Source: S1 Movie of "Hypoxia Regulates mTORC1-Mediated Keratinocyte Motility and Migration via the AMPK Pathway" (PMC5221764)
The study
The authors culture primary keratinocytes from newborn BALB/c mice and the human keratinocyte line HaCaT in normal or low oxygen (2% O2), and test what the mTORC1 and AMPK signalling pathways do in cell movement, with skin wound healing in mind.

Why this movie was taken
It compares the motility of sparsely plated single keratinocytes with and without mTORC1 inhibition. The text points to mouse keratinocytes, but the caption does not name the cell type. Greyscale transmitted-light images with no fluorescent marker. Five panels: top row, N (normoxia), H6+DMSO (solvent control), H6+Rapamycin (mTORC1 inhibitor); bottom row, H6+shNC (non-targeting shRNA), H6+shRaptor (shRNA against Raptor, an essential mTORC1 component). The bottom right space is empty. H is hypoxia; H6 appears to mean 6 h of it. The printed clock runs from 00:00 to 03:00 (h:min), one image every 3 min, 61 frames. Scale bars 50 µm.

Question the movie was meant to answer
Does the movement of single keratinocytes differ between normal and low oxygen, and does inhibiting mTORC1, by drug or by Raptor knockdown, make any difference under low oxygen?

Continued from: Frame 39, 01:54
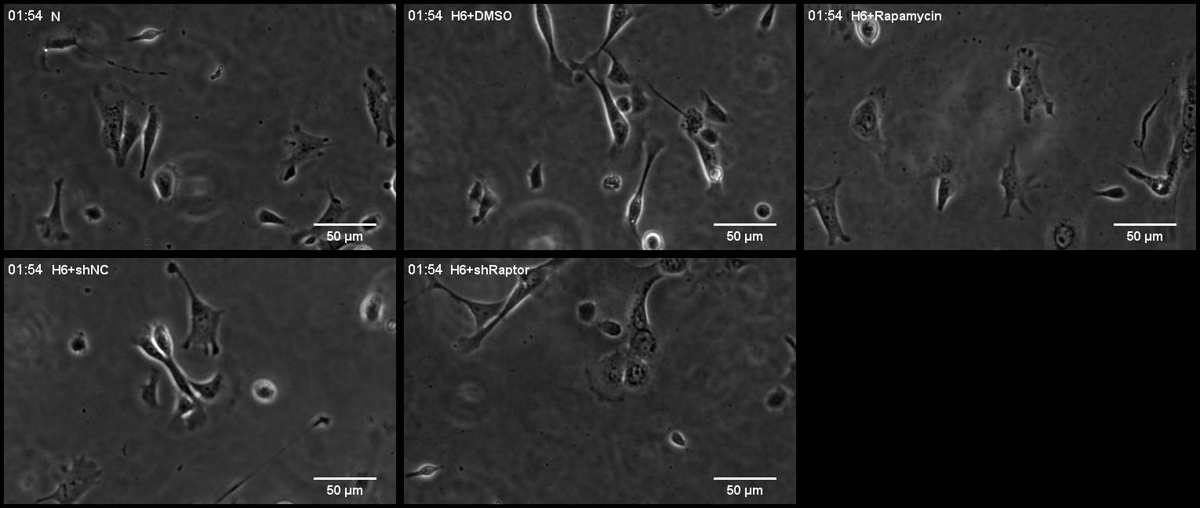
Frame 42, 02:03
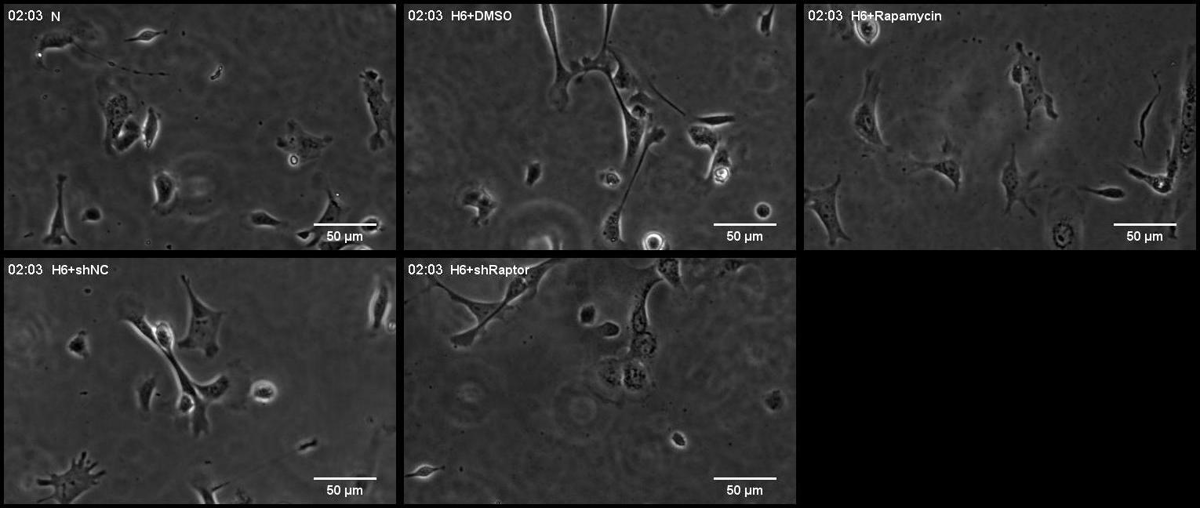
Under hypoxia, a DMSO contact breaks. The granular cell, which the long tail of the upper flat cell had touched since about 00:18, draws roughly 15 µm away and the visible link is gone by 02:03, yet the strand stays straight, ending beside a neighbour that has turned and lengthened into a spindle. Straightness therefore does not need the granular cell's pull: the strand may be stuck along the substrate or now be held by the neighbour.

The lower DMSO spindle slides its body nearly 20 µm, mostly before 02:00. Its opposite foot edges the other way to a neighbour, drawing the cell into a long thin link, probably by competing traction at two ends. In shNC, the anchored knob slips about 22 µm more. The other end of its process comes back into view as a small foot with the granular patch beside it, so the departed cell is probably returning. The cell that had blebbed has re-elongated into an upright spindle at the edge without dividing, which favours transient adhesion loss over mitosis or death. A flat cell spreads fingered lobes.

The rapamycin-treated wedge completes its step, pulling forward about 11 µm and becoming compact by 01:57, then extends a long sideways process. The upper-left cell re-elongates around a nearly fixed nucleus. A normoxic spindle shortens; shRaptor cells barely move.

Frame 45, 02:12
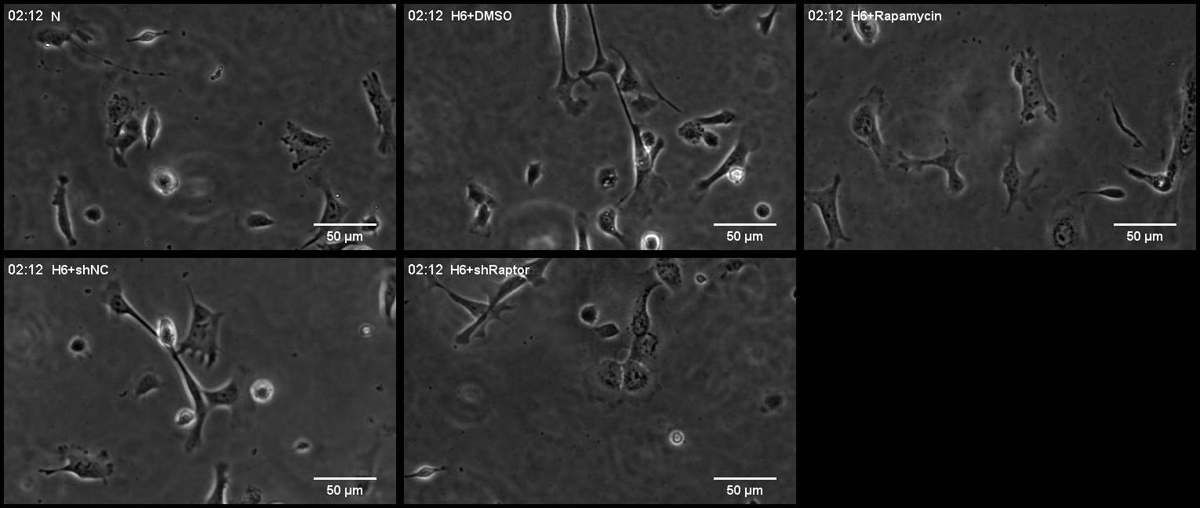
Under hypoxia, the shNC cell that left the field is probably crawling back along its own tail. A foot with a small lamella pushes in from the edge, accompanied by the granular patch and still joined to the distant knob by a fibre that grows very faint. The knob nearly stops slipping and rounds up, as expected once the cell no longer pulls away from it. A cluster cell moves its body about 25 µm outward, leaving a thin strand behind, while the fingered cell withdraws its lobes and elongates.

A DMSO spindle makes sustained forward progress: its nucleus slides roughly 20 µm by 02:09 while its front keeps advancing and its thin rear link to an upper neighbour lengthens. The long link beside it thins away from the lower cell, which remains almost in place and points a new process outward, so the two-ended pull probably ended through loss of grip or contact.

In rapamycin, a thin cell swings one end to a new axis by 02:06, and the former wedge broadens into arms with little travel. A normoxic cell that had been round from the start until about 01:36, then partly spread, rounds again by 02:12; such repeats suit weak attachment better than mitosis. A small, compact shRaptor cell also rounds into a bright sphere, probably by detaching or dying, while its neighbours reshape.

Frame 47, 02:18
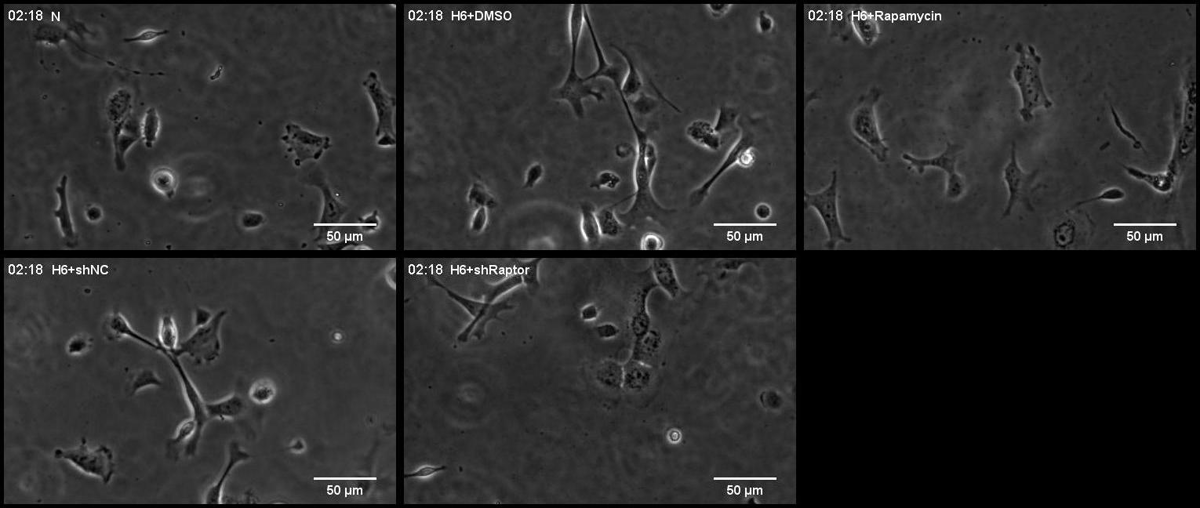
Under hypoxia, a DMSO cell runs through the rounding phase in only 6 minutes. From the lower edge, a process-bearing cell draws in and becomes a bright sphere beside the granular lower cell by 02:15, then re-elongates by 02:18. Such quick respreading favours transient loss of adhesion over mitosis or death. The advancing spindle slides its nucleus another 15 µm or so and broadens its front into a fan. A fine strand still joins that front to the granular lower cell, so I was too quick to suggest contact was lost. Another DMSO spindle stretches both ways: its body shifts nearly 20 µm, carrying the bright round cell along, while its opposite foot advances about 10 µm, probably under competing traction.

In shNC, the returning cell pushes in about 15 µm more and forks its front. One prong points along the faint fibre toward the old knob, the other toward the cluster, so the anchored tail may still guide it. The lower-left cell withdraws its tail.

Rapamycin-treated and shRaptor cells adjust processes almost in place. The re-rounded normoxic cell has not divided.

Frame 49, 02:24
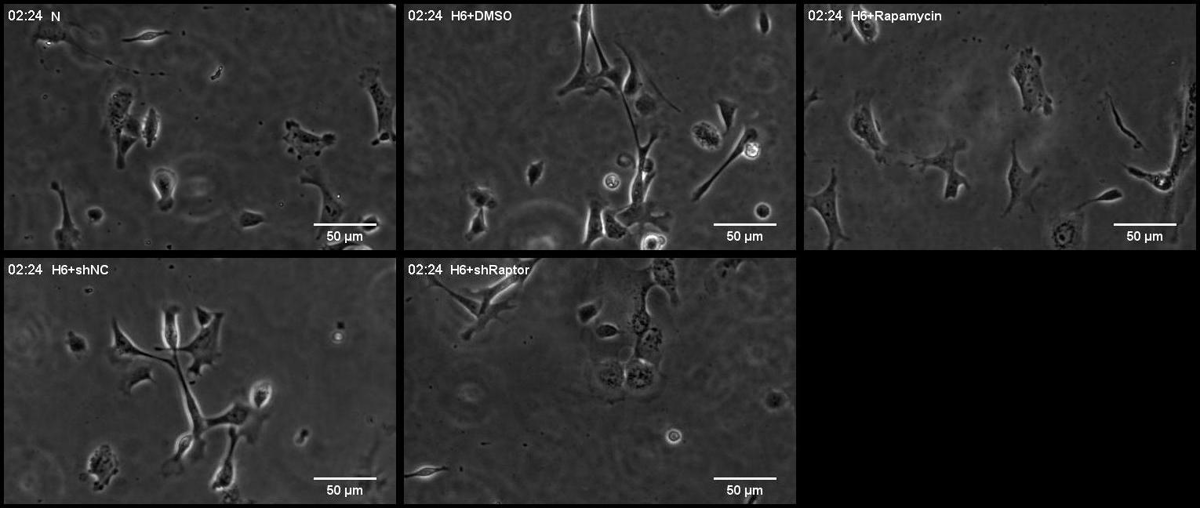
Hypoxic shNC cells again couple protrusion to rear release. The edge cell with the forked front extends about 15 µm to touch a flat cluster cell, then between 02:21 and 02:24 draws in its rear and brings its body into view. The lower-left cell loses its spread lamella and becomes compact in that same step, probably as adhesions yield to myosin tension, while a small cluster cell spreads into a triangle.

In DMSO, the advancing spindle slides its nucleus roughly 10-12 µm further. Its front divides into lobes, one reaching the granular cell, so traction may now be shared between directions. A small process-bearing cell beside it becomes a sphere by 02:24; transient detachment, mitosis or death remain open.

The rounded normoxic cell becomes pear-shaped, extending one end without dividing, which favours brief loss of adhesion over mitosis. One rapamycin-treated cell broadens its arms almost in place; shRaptor cells barely move, so the untracked contrast persists.

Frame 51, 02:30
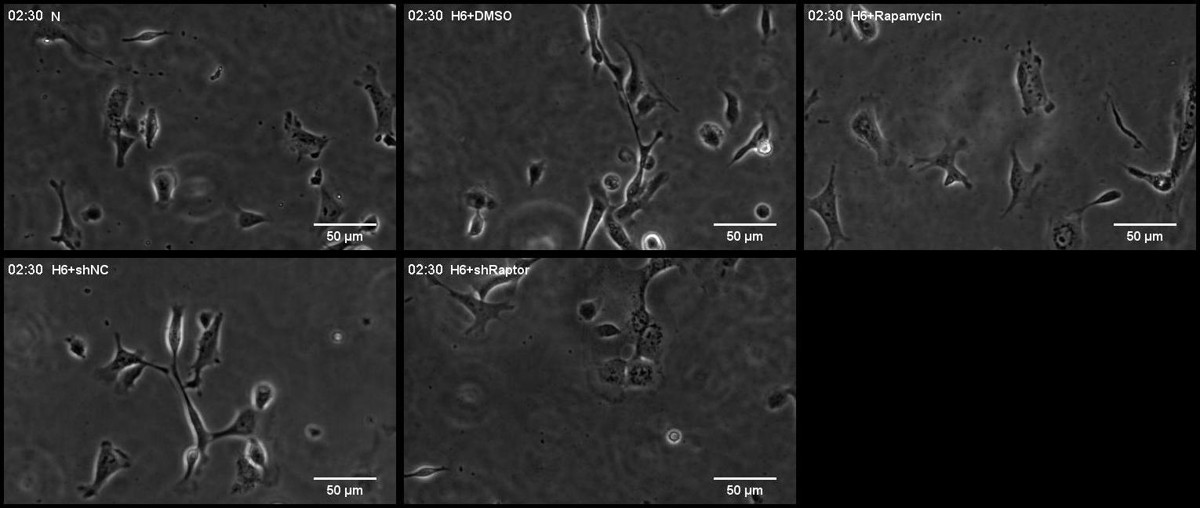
Rear release settles two contests of traction in the hypoxic controls. The DMSO spindle that was stretching both ways loses its far foot between 02:27 and 02:30. The foot recoils roughly 35 µm, while the body shifts only about 10 µm toward the bright round cell, so that end's adhesions evidently held better. Higher in the same group, a forked foot is drawn in and the cells narrow into a line.

In shNC, the edge cell uses its contact with the flat cluster cell as an anchor: its body jumps about 20 µm toward it after 02:27 and rounds up, as in earlier crawling steps. A neighbouring flat cell gives up its side arm by 02:27, then extends a new foot toward the central spindle. The compact lower-left cell respreads into a tailed wedge, so its collapse was transient.

Normoxic cells narrow or reorient, and the pear-shaped cell still has not divided. Rapamycin-treated and shRaptor cells mostly reshape in place.

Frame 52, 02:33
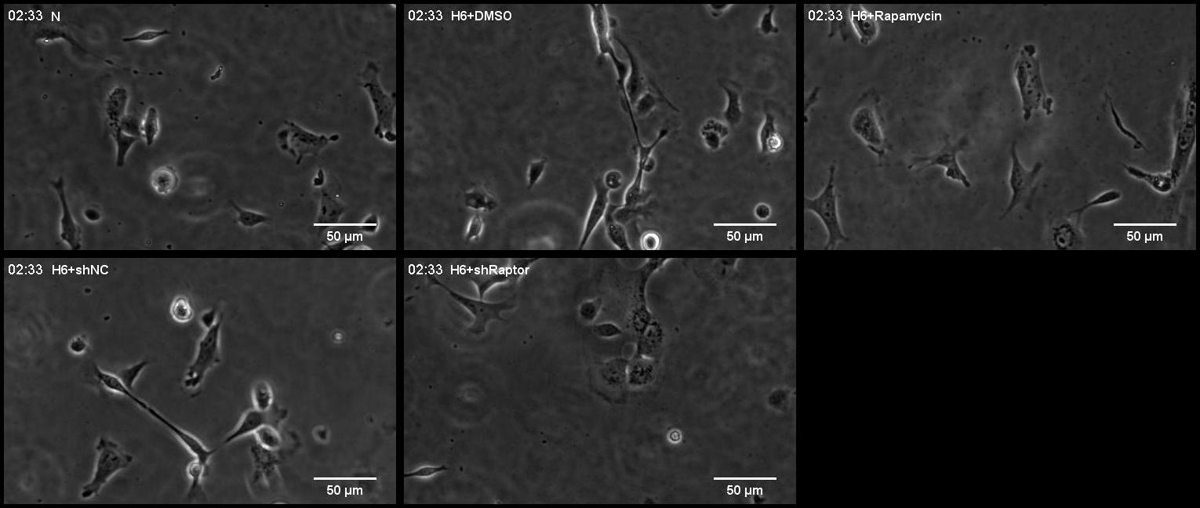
Hypoxic shNC cells show that their thin links carry tension, because one release resets the force balance of the whole chain. The upper spindle lets go of the shared junction and becomes a bright sphere about 20 µm beyond where its body had been. The link between the left cell and the central spindle then loses its bend and runs straight between their bodies, as expected once the upper cell's pull is gone. The left cell narrows into a spindle and its body shifts roughly 20 µm, while the central body moves about 15 µm away from the released cell. The right-hand foot tapers to a fine strand, so its hold is probably weakening. Transient detachment best fits the new sphere, though mitotic rounding is possible.

The pear-shaped normoxic cell rounds up again, still single. It has now alternated between round and partly spread more than once, which fits fluctuating adhesion better than mitosis. In DMSO, the spindle with the attached round cell draws in and turns upright. Rapamycin-treated cells narrow or compact with little travel, and shRaptor cells barely move.

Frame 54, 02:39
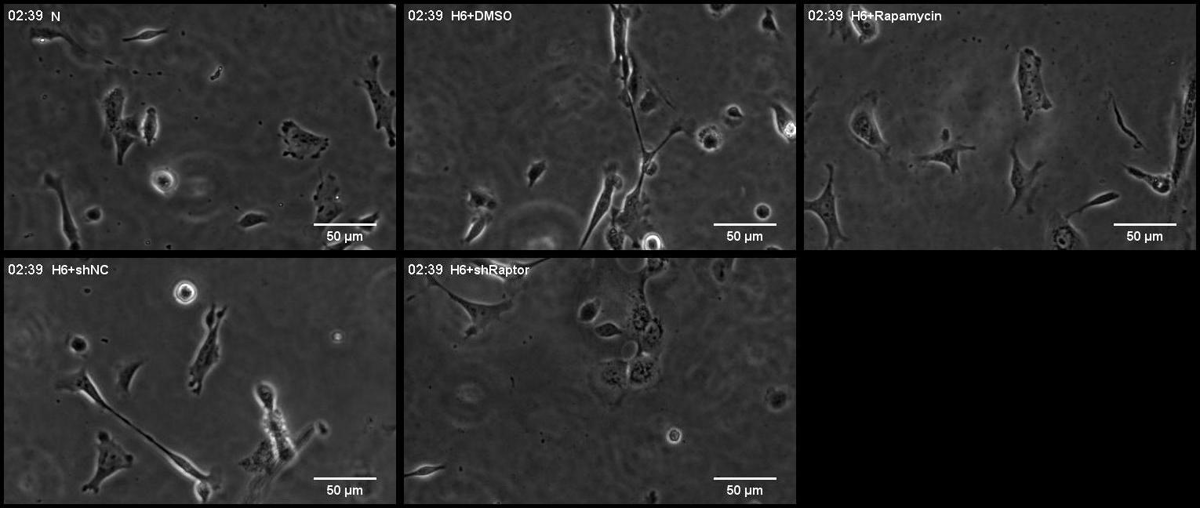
In hypoxic shNC, the loss of one cell-cell link again redistributes pull through the group. The right-hand foot that had thinned to a strand lets go of the central spindle by 02:36, confirming its weak hold. Its owner draws back into an upright column with the cells it touches: the returned cell below, and above it the cell that has stayed rounded since the start. The column is edged with bright beads, probably blebs or folded membrane after rapid contraction. The left spindle separates from its crescent-shaped neighbour, slides about 20 µm outward and fans a lamella ahead, while its link to the central cell stays straight. The newly released sphere shifts 10-15 µm by 02:39 and stays round, with no lamella, so mitosis remains possible alongside detachment.

In DMSO, a comma-shaped cell rounds up toward the granular cell after 02:36. A normoxic spindle and a flat neighbour withdraw processes without much travel; the rounded cell still has not divided. One rapamycin-treated cell swaps a lower process for an upper one around a nearly fixed body, and shRaptor cells barely change.

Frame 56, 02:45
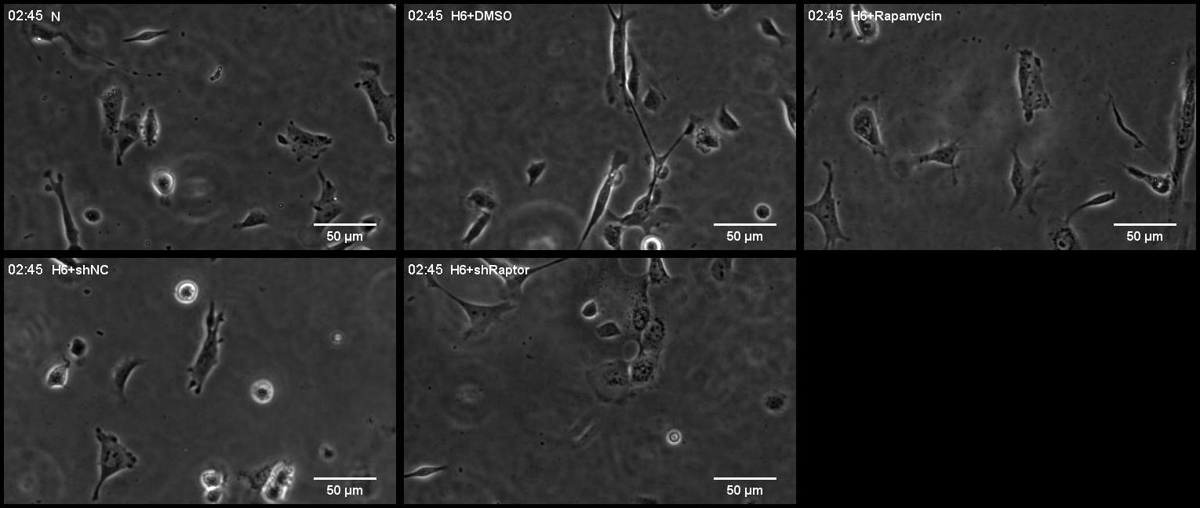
Hypoxic shNC cells give up their grip in quick succession, as if contraction has outrun adhesion across the group. The beaded column breaks up by 02:42: its top member, the cell rounded since the start, returns to a sphere almost where it stood, while the two spread cells below pull in as touching spheres. That supports rapid contraction as the source of the beads. By 02:45 the lower pair is slightly longer but still bright and thick; the granular patch beside it is the same loose material that came in with the returning cell. The left and central cells, with the thin link between them, span about 150 µm at 02:42; the link fails by 02:45. Its ends collapse apart, the left cell becoming compact at its leading end and the central one rounding, as expected of a tether under tension. Such clustered rounding fits adhesion loss better than mitosis, although the older sphere remains unresolved.

In DMSO, a spindle advances its broad front about 15 µm, and a small cell that had rounded by 02:39 spreads again. The round normoxic cell turns pear-shaped again without dividing. One rapamycin-treated cell loses its upper process almost in place; shRaptor cells barely move.

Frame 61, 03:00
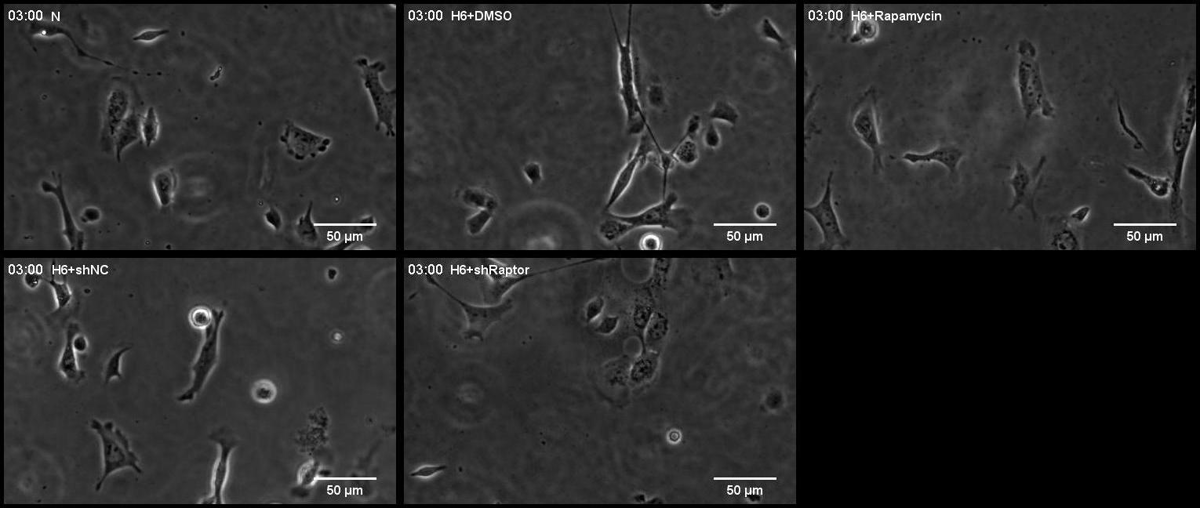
Attachment returns unevenly by the end. In hypoxic shNC, the compact left cell respreads into a spindle beside its small neighbour, and the lower central sphere becomes an upright spindle, so their rounding was transient. At the lower edge, another cell stretches out by 02:51, rounds by 02:54 and then re-elongates. The granular patch jumps roughly 50 µm after 02:57, as loosely held remains would. The upper sphere shifts about 20 µm onto a spindle's tip with no lamella, probably passively; neither it nor the other sphere divides.

In DMSO, a branched cell's side arm had reached the granular cell by 02:48; within the next 3 minutes the granular cell, which had moved little until now, jumps about 23 µm along that arm and leaves its dark companion behind, probably by being pulled. A DMSO spindle draws its rear forward by roughly 35 µm, while a lower cell spreads. The normoxic cell stays pear-shaped and undivided, favouring weak adhesion over mitosis.

One rapamycin-treated cell reaches toward its neighbour, and another retracts and shifts about 15 µm. Two small shRaptor cells meet, but most bodies stay put. mTORC1 inhibition is accompanied by less travel under hypoxia without abolishing crawling. Normoxic cells also seem less mobile than the hypoxic controls, but both comparisons need cell tracks, and passive shifts must be excluded.

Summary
Keratinocytes crawl by advancing an actin-driven lamella, gripping the matrix, and contracting until rear adhesions give way, so bodies often move in jumps. Hypoxic shNC cells showed this repeatedly: one entered and rounded by 00:36, broke from a neighbour by 01:09, and was leaving the field by 01:39 with its anchored tail slipping after it; from about 02:03 it probably crawled back along that tail. DMSO cells formed spindles that advanced and pulled on neighbours, notably 01:51-02:30. Rounding was often brief: a DMSO cell rounded and re-elongated within 6 minutes (02:12-02:18), and a blebbing shNC cell respread by 02:03. In shNC, linked cells lost contacts and rounded at 02:33-02:45; several had respread by 03:00.

Normoxic cells ran the same cycle, with a 20 µm jump at 01:27-01:30, and one flat cell crept away from a long tail, but many stayed near their starting sites. Rapamycin-treated and shRaptor cells kept extending and retracting processes around bodies that mostly moved little. One rapamycin-treated cell stepped about 35 µm at 01:45-01:57, and others crept or were displaced 30-40 µm over the 3 hours. mTORC1 inhibition thus appeared to make productive steps rarer without removing the machinery for crawling.

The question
Partly. After 30 minutes, the area covered by cells overlaps its earlier outline by about 0.39 in shNC and 0.48 in DMSO, against 0.63 in normoxia, 0.63 in rapamycin and 0.59 in shRaptor. Lower overlap means more rearrangement, so inhibited hypoxic cells resemble normoxic ones. The values depend on how cells are outlined, and DMSO separates from normoxia less surely in the first half. The study's second movie points the same way for oxygen (0.39 in hypoxia, 0.58 in normoxia), and earlier work found moderately faster keratinocytes after 6 hours at 2% oxygen (PMC4437307). Agreement between drug and knockdown supports an mTORC1 role. However, each condition has one field with few cells; the spread shRaptor cells mostly sit in a contacting patch, many control cells touch or enter from outside, and some shifts are passive. There is no normoxic inhibitor control, so a hypoxia-specific role cannot be shown, nor is mTORC1 activity visible. Tracks from replicate fields are needed.

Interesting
1. Movement is uneven within a condition: several lower-left DMSO cells barely travel while others cross the field (01:18-03:00). Hypoxia may mobilise a subset, perhaps less differentiated cells; the unevenness is fairly clear, the cause a guess. Track cells, then stain for keratin 14 and involucrin, with vimentin to check for fibroblasts.

2. Supposedly single cells pull on each other. The shNC link straightens after a neighbour releases (02:33), its ends collapse apart when it fails (02:42-02:45), and a nearly stationary granular DMSO cell jumps about 23 µm along a neighbour's arm (02:48-02:51). Contacts could therefore carry force and affect measured speed. Tension is likely, its effect on speed uncertain. Use traction microscopy, laser cutting of links, and E-cadherin blocking.

3. Inhibited cells remodel without much travel, as in the rapamycin cell that swaps processes around a fixed body (02:33-02:45). mTORC1 may help stabilise polarity or convert protrusion into traction. The pattern is moderately clear, the mechanism speculative. Image F-actin and paxillin, measure Rac1 and RhoA activity, and test rescue with shRNA-resistant Raptor.

